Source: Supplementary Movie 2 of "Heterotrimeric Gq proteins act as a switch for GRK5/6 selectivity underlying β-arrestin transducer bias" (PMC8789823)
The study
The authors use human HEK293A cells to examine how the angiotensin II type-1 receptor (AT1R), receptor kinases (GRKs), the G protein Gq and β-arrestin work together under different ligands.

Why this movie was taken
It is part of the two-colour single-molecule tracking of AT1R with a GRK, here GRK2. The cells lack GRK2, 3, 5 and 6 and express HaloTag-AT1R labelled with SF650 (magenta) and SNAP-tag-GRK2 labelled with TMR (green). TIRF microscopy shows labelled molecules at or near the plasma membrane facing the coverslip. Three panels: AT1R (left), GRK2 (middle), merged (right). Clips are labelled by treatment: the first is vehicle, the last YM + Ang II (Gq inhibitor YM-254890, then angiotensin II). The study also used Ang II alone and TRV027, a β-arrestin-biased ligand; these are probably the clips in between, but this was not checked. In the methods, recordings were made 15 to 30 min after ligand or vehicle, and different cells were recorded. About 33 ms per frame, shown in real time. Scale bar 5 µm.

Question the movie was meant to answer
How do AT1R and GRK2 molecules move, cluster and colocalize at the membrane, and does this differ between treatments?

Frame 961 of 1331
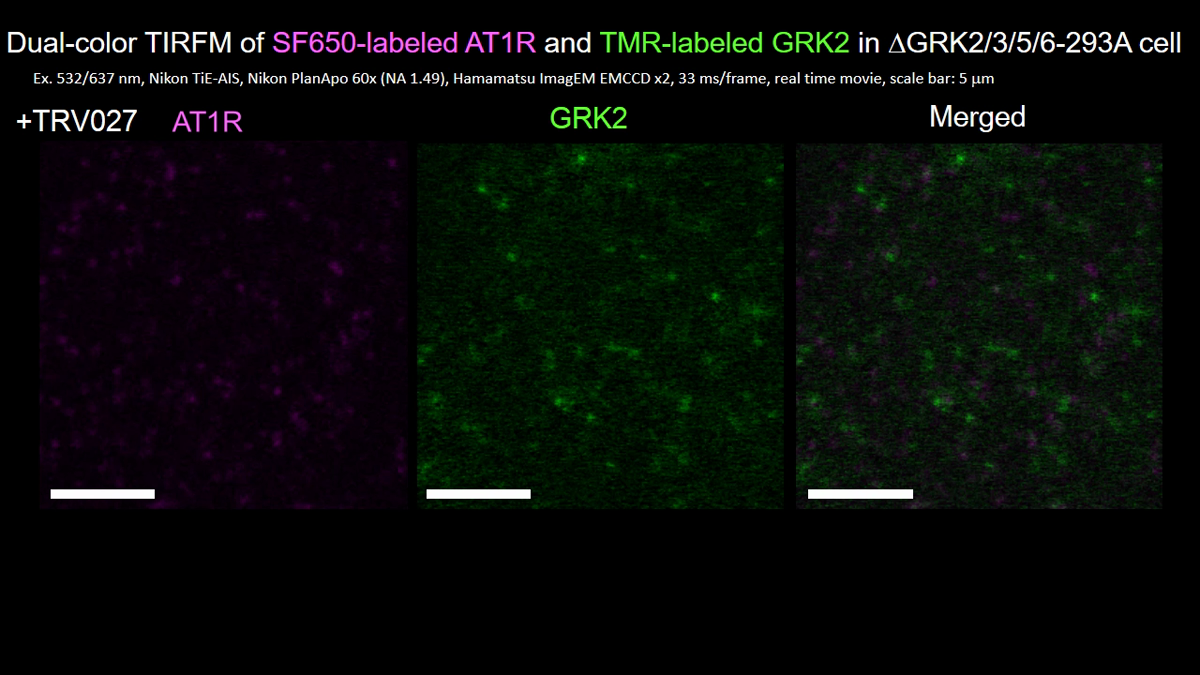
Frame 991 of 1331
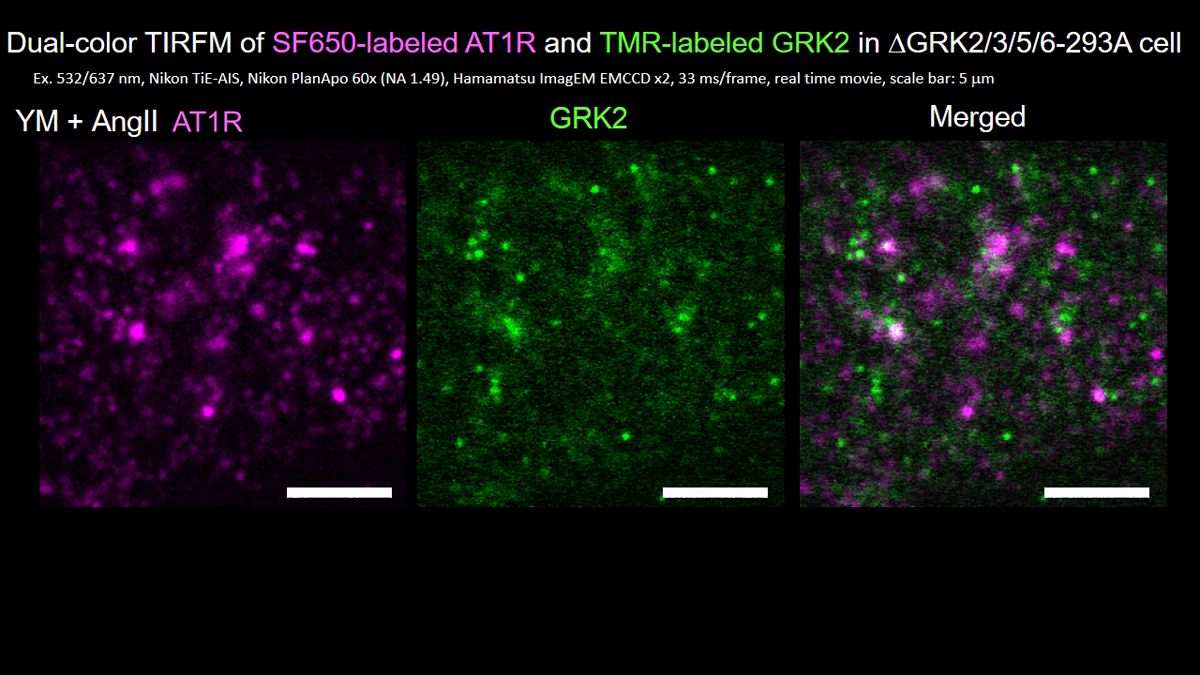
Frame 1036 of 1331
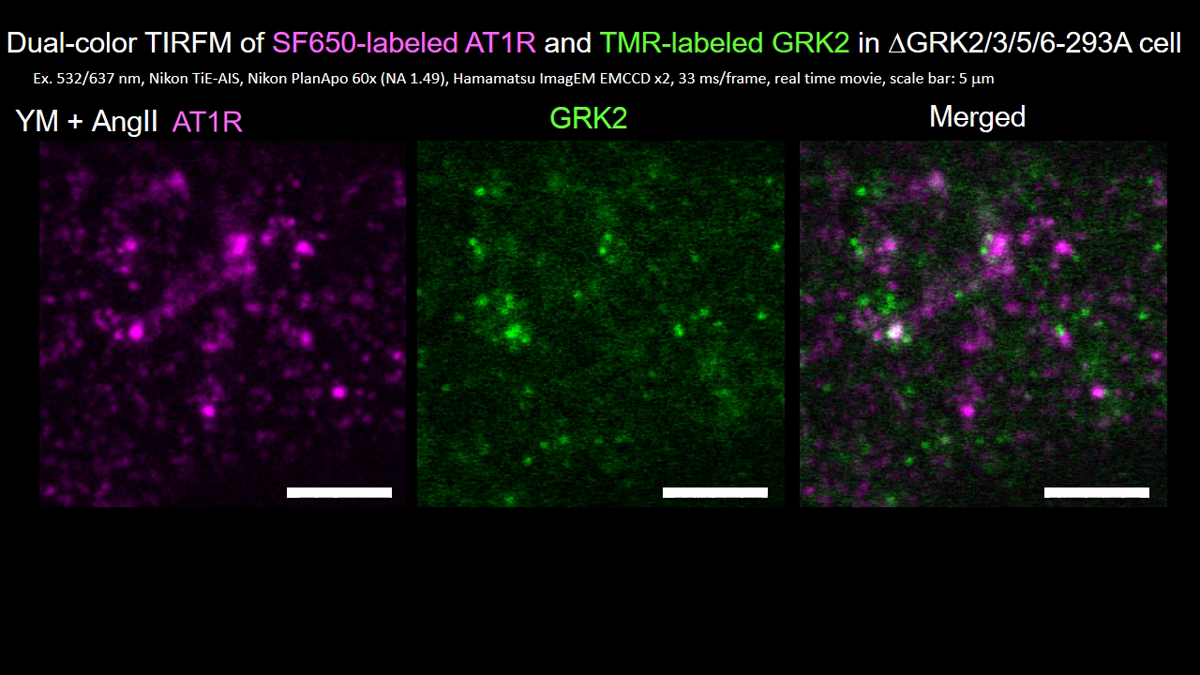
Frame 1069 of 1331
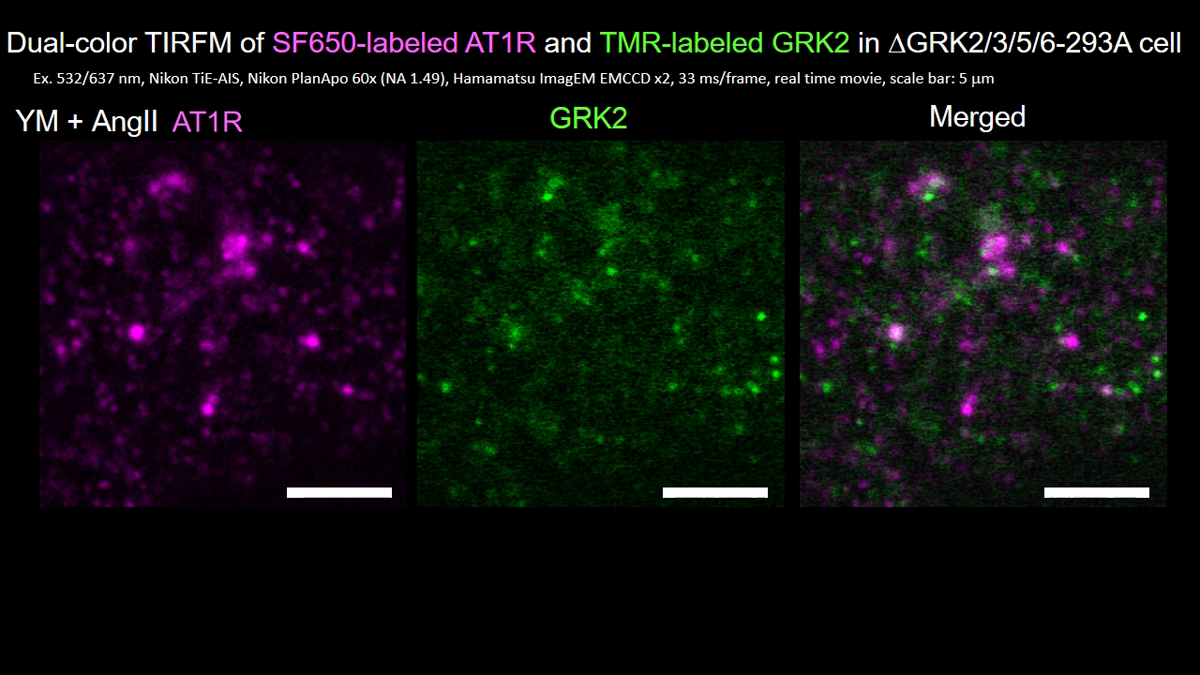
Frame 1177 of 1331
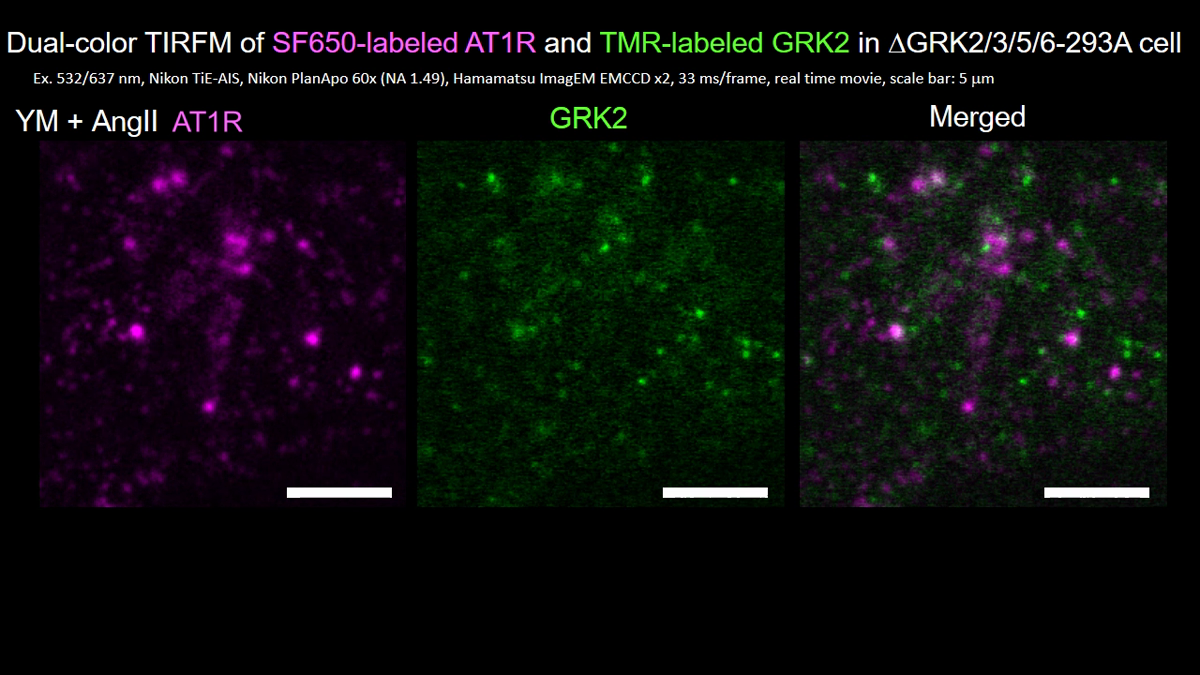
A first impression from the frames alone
GRK2 gathers around AT1R clusters in sub-second group bursts while Gq is inhibited. Frames: several GRK2 spots crowd around the shared cluster for about 0.6 s, then nearly half their signal is lost within about 0.2 s, while GRK2 on the cluster itself changes less. A second site shows a similar rise and fall. Several kinases lost together are hard to explain by bleaching of one dye. Established: YM-254890 blocks Gq, and GRK2 binds Gβγ. Inference: short pulses of Gβγ from Gi or another G protein, or of lipid, around a receptor hub.

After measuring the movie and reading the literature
Flickering kinase spots beside one receptor cluster
In one cell, GRK2 signal beside one receptor cluster fell by nearly half in a fifth of a second, but one bright patch carried most of that loss and the tests did not show several kinases leaving together, although one or two such events could not be ruled out.

The claim needs three tests. Arrival times of single tracked molecules could not be run at 0.1 s sampling. A test of Gbg or lipid needs toxins, mutants or a reporter not in the movie. A synchrony test could be run, and at the hub it came out against the claim, though with low power.

What is seen: in one cell, GRK2 in the ring round one AT1R cluster lost 47% between frames 1051 and 1057, the core lost 11%, the field median was steady, and AT1R there did not fall. A second site rose and fell twice. The start of the first reader's window is less secure, because the clip opens with a frozen still and then a laser-on decay.

What fails is the group. One patch 0.58 um from the core makes up about 58% of the loss, while a satellite below it is unchanged; site-2 spots leave 0.1 s apart. Separate points round the hub do not fluctuate together: -0.005 against a median of 0.022 at 169 control positions. That test finds eight synthetic bursts in 90% of trials, four in half, two almost never. So repeated bursts are unlikely; one or two are not excluded.

Evidence the other way: site 2 co-varies more than 98% of controls, its largest drop is unusual by shuffling (P=0.003, a test that bright controls often pass too), and the hub patch and one site-2 spot fall in the same 0.1 s step. This GRK2 clip also has the heaviest upper tail of fluctuation of the eight clips.

Specificity is weak rather than refuted. Twelve positions in the same cell have larger drops than the hub (over 30). Among four comparably bright rings in other clips, two reach 44% and two do not. In the GRK5 movie satellites gather and fade round one shared cluster by eye, without so large a fall (24% at most).

The patch is as bright as the top 3% of isolated spots, and the paper infers multimeric immobile GRK2. Turnover of a few multi-dye particles in a GRK2-rich patch is therefore the simplest account, at about 70%; this is inference, and departure, blinking and bleaching cannot be told apart. The source already describes shared immobile AT1R-GRK2 domains and colocalisations nearly all shorter than 0.8 s, without plotting local crowding through time. Searches found no GRK2 group bursts. I rate it as ordinary.

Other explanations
(1) Pulses of free Gbg or lipid recruiting GRK2 in groups: about 8%. For: GRK2 uses Gbg (established), GRK2 ring signal at the hub is at the 96th percentile of positions, site 2 co-varies, hub and one site-2 spot fall in the same step. Against: no hub synchrony, one dominant patch, 44% losses in 2 of 4 comparably bright rings without Gq block. The GRK5 comparison is weak evidence against, since the paper also finds GRK5 close to Gbg (Fig. 6 text). The mechanism itself is untested.
(2) Local membrane or axial movement: about 12%. For: hub GRK2 ring correlates with AT1R ring (0.26) and with its own core (0.49), partly spill-over. Against: AT1R does not fall at 1051-1057; site 2 GRK2-AT1R correlation 0.016. No membrane dye.
(3) Whole-field illumination, focus or encoding: about 3%. For: field mean falls 36.1 to 30.5 during 1015-1030, and mean above median falls 22% at 1051-1057. Against: median steady; hub-rest correlation -0.07, hub-site 2 0.16.
(4) Undetermined or a mixture: the rest. Bleaching or blinking of one multi-dye spot belongs to the main explanation.

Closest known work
Nearest opened: PMC8789823 (source), same cells and molecules: short AT1R-GRK2 colocalisation, immobile co-clusters, multimeric GRK2. Left as new: only a description of satellites flickering round 1 cluster; no demonstrated new behaviour. PMC10778740 (opened): AT1R aggregation by ligand, little effect of YM on oligomers; no GRK imaging. PMC6570657 (passages opened): rhodopsin clusters that repeatedly form and vanish, transducin co-distributing; native discs, no GRK2. Sungkaworn et al. 2017 hot spots: seen only as a citation. PMC7041944: listing only. Six searches returned no GRK2 group bursts.

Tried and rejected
Six-sector time-shuffle variance: significant at the hub (P=0.0005) and site 2 (P=0.0005) but also at 84% of 122 controls, so not usable. Spot counts at the hub: mean 2.26, variance 1.61, below Poisson, but the 9 px exclusion window caps counts. Threshold event counting: 62 to 121 events in each GRK2 clip and 59 to 119 in each GRK5 clip, inflated in dim clips, not used for specificity; the YM GRK2 clip also has the highest upper-tail normalised fluctuation (95th percentile 4.2 against 2.5-3.1 elsewhere), which is against my reading, though display scaling differs between clips. Not run: arrival-time Poisson test on single tracks, impossible at 0.1 s sampling with overlapping spots. One script failed and was rerun.

